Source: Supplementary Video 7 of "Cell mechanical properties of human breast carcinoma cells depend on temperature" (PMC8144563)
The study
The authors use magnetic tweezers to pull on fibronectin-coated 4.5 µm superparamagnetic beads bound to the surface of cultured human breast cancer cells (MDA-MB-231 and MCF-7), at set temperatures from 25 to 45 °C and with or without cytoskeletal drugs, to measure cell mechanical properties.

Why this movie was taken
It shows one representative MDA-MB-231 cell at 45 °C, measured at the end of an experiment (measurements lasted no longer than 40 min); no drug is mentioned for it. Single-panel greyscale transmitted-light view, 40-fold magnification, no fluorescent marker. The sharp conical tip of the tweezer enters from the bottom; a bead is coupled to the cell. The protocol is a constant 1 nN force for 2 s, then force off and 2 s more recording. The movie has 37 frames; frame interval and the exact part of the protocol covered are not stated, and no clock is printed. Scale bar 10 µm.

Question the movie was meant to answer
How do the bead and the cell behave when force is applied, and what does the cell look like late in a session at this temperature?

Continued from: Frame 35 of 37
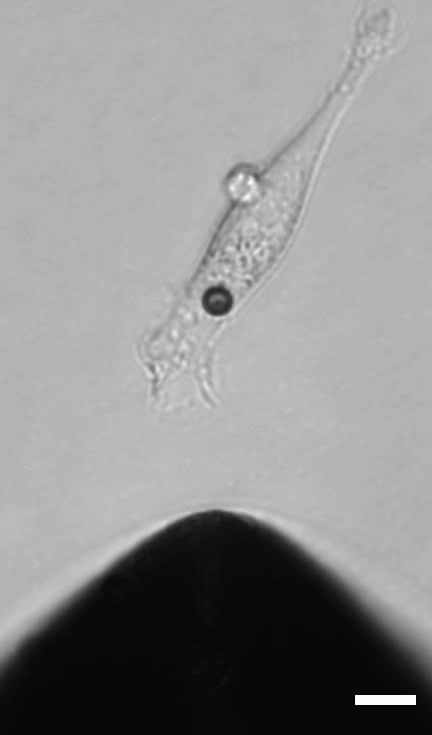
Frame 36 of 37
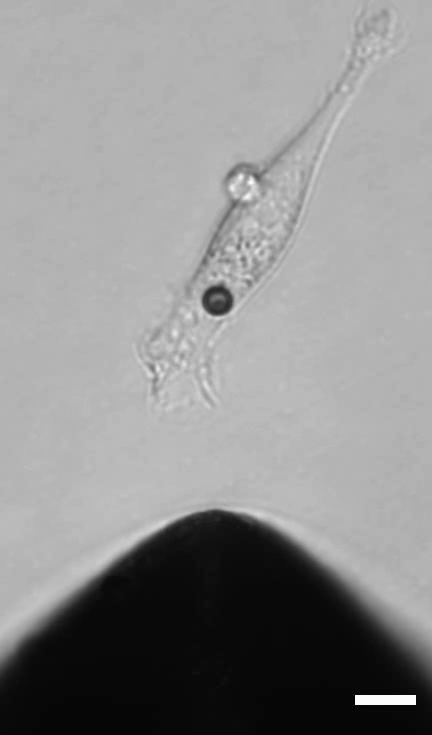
The cell surface under the bead shows no resolvable recovery in this step, and roughly 0.4 to 0.45 µm of the 0.9 µm stretch remains. The fibronectin-coated bead lies about 0.03 µm farther from the tip relative to the cell body while the nearby margin and granules hold their places. The shift is within the jitter seen between neighbouring frames.

The remaining offset is therefore still best read as a mixture that this movie cannot separate: very slow relaxation of the actin cortex and integrin linkage, plus lasting crosslink rearrangement, bond slippage or slight rolling. The dark feature remains at the bead's rear edge, so there is no sign of much rolling. The flank body is unchanged and the lamella stays spread, so the bead's attachment and the cell's substrate adhesions still hold after the pull.

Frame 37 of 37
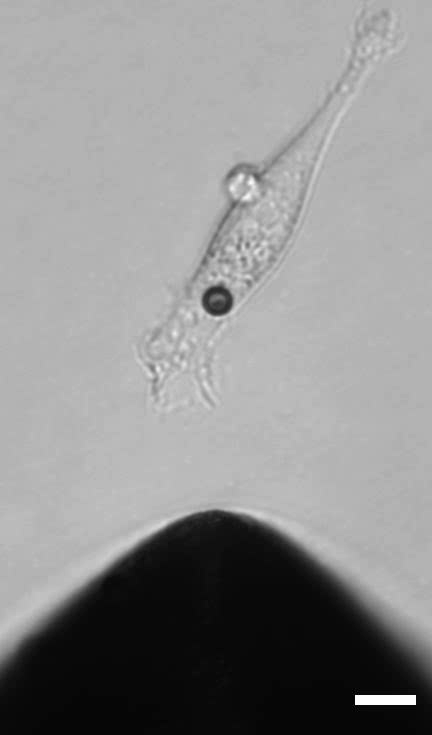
The cell surface under the bead did not visibly change in this last step, so the record ends with roughly 0.45 µm, about half of the 0.9 µm stretch, unrecovered. The fibronectin-coated bead keeps its place against the nearby margin and granules, and the small shift suggested at frame 36 does not build into further return.

Over the whole movie, the bead's surroundings gave quickly, crept at a slower rate, then recovered about half the displacement, as expected of a viscoelastic cortex coupled through integrins. MDA-MB-231 cells pulled in the same way at 37 °C also recover only partially (PMC7417586), so the offset need not mean heat damage. The rest may be slow relaxation, crosslink rearrangement, bond slippage or slight rolling; this recording is too short to tell. The cell remains spread and anchored, and its lamella stayed active, with internal features and ruffles rearranged since the start; the fainter front edge is probably compression, not retraction. Late in a session at 45 °C, this cell can therefore still carry and partly recover from a local pull, but one cell without a cooler comparison cannot show whether heat softened or stiffened it.

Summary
The fibronectin-coated bead grips this MDA-MB-231 cell, probably through integrins linked to the actin cortex, so the magnetic pull loads that linkage directly. No clock is given. Displacement builds over 15 frames, 8 to 22; if that is the 2 s pull, each frame lasts about 0.13 s.

The cell was steady in frames 1–7 (about 1 s), probably unloaded. By frame 8 its surface gave about 0.3 µm toward the tip. It then crept more slowly, to about 0.6 µm at frame 11 and 0.9 µm at frames 20–22. At frame 23 the bead jumped back about 0.15 µm, driven probably by elastic tension in the cortex and linkage. Recovery slowed, and from frame 31 about 0.45 µm remained, with no clear change through frame 37. This is viscoelastic behaviour: quick give, creep and partial recoil. The creep follows a weak power law (exponent about 0.3) better than a simple approach to a plateau, as reported for these cells at 37 °C, where recovery is also only partial (PMC7417586). The cell stayed attached throughout, while its lamella slowly rearranged.

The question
The movie answers this partly. Under force, the bead moves toward the tip while staying attached, quickly at frame 8 and then more slowly (frames 9–22). After probable release it recovers about half its displacement (frames 23–31), then shows no resolvable return. Granules a few micrometres behind it move by no more than about 0.1 µm, so the strain is local. Late in the session at 45 °C the cell is still spread, polarised and anchored (frames 1 and 37), with one round body on its flank and a moving lamella.

The force timing is inferred, and the last 0.45 µm could be slow relaxation, crosslink rearrangement, bond slippage or rolling. In companion movies of the same cell line, the bead moved about 0.45 µm late at 25 °C and about 0.8 µm early at 45 °C. With one cell each, that cannot show whether heat changed stiffness or viability.

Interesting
A small dark feature stays on the bead's rear edge through pull and recoil, moving as far as the bead itself. It could be membrane or actin gathered around the bead, perhaps early engulfment, or merely attached material. Engulfment is plausible because such beads are usually internalised after about 40 min (PMC7417586). I am confident it moves with the bead, not of its identity. Actin and membrane reporters, with an engulfment inhibitor, would test this.

The round body on the flank keeps its size and place. It could be a stalled bleb, a heat-stress sign, or debris. Confidence is low, since about 5 s is short for a bleb cycle. Minutes-long imaging with a membrane dye and a cell-death marker, at 37 and 45 °C, would help.

Lamellar features and ruffles shift by about 0.4 µm over the movie, many of them rearward and against the pull, while most of the cell body moves about 0.1 µm. The foot at the other end also rearranges. At roughly 5 µm per minute, if the inferred timing is right, this is near the fast end of lamellipodial actin flow in other cells (0.5–7 µm per minute, PMC2535565); organelle transport or membrane ruffling could also contribute. Similar restlessness appears in the companion cell early at 45 °C and much less in the one late at 25 °C, so faster motor and actin turnover in the heat is a reasonable guess. I am fairly confident of the movement and much less so of its cause. Labelled actin and organelles in unpulled cells at both temperatures, with and without nocodazole or an actin drug, would test it.

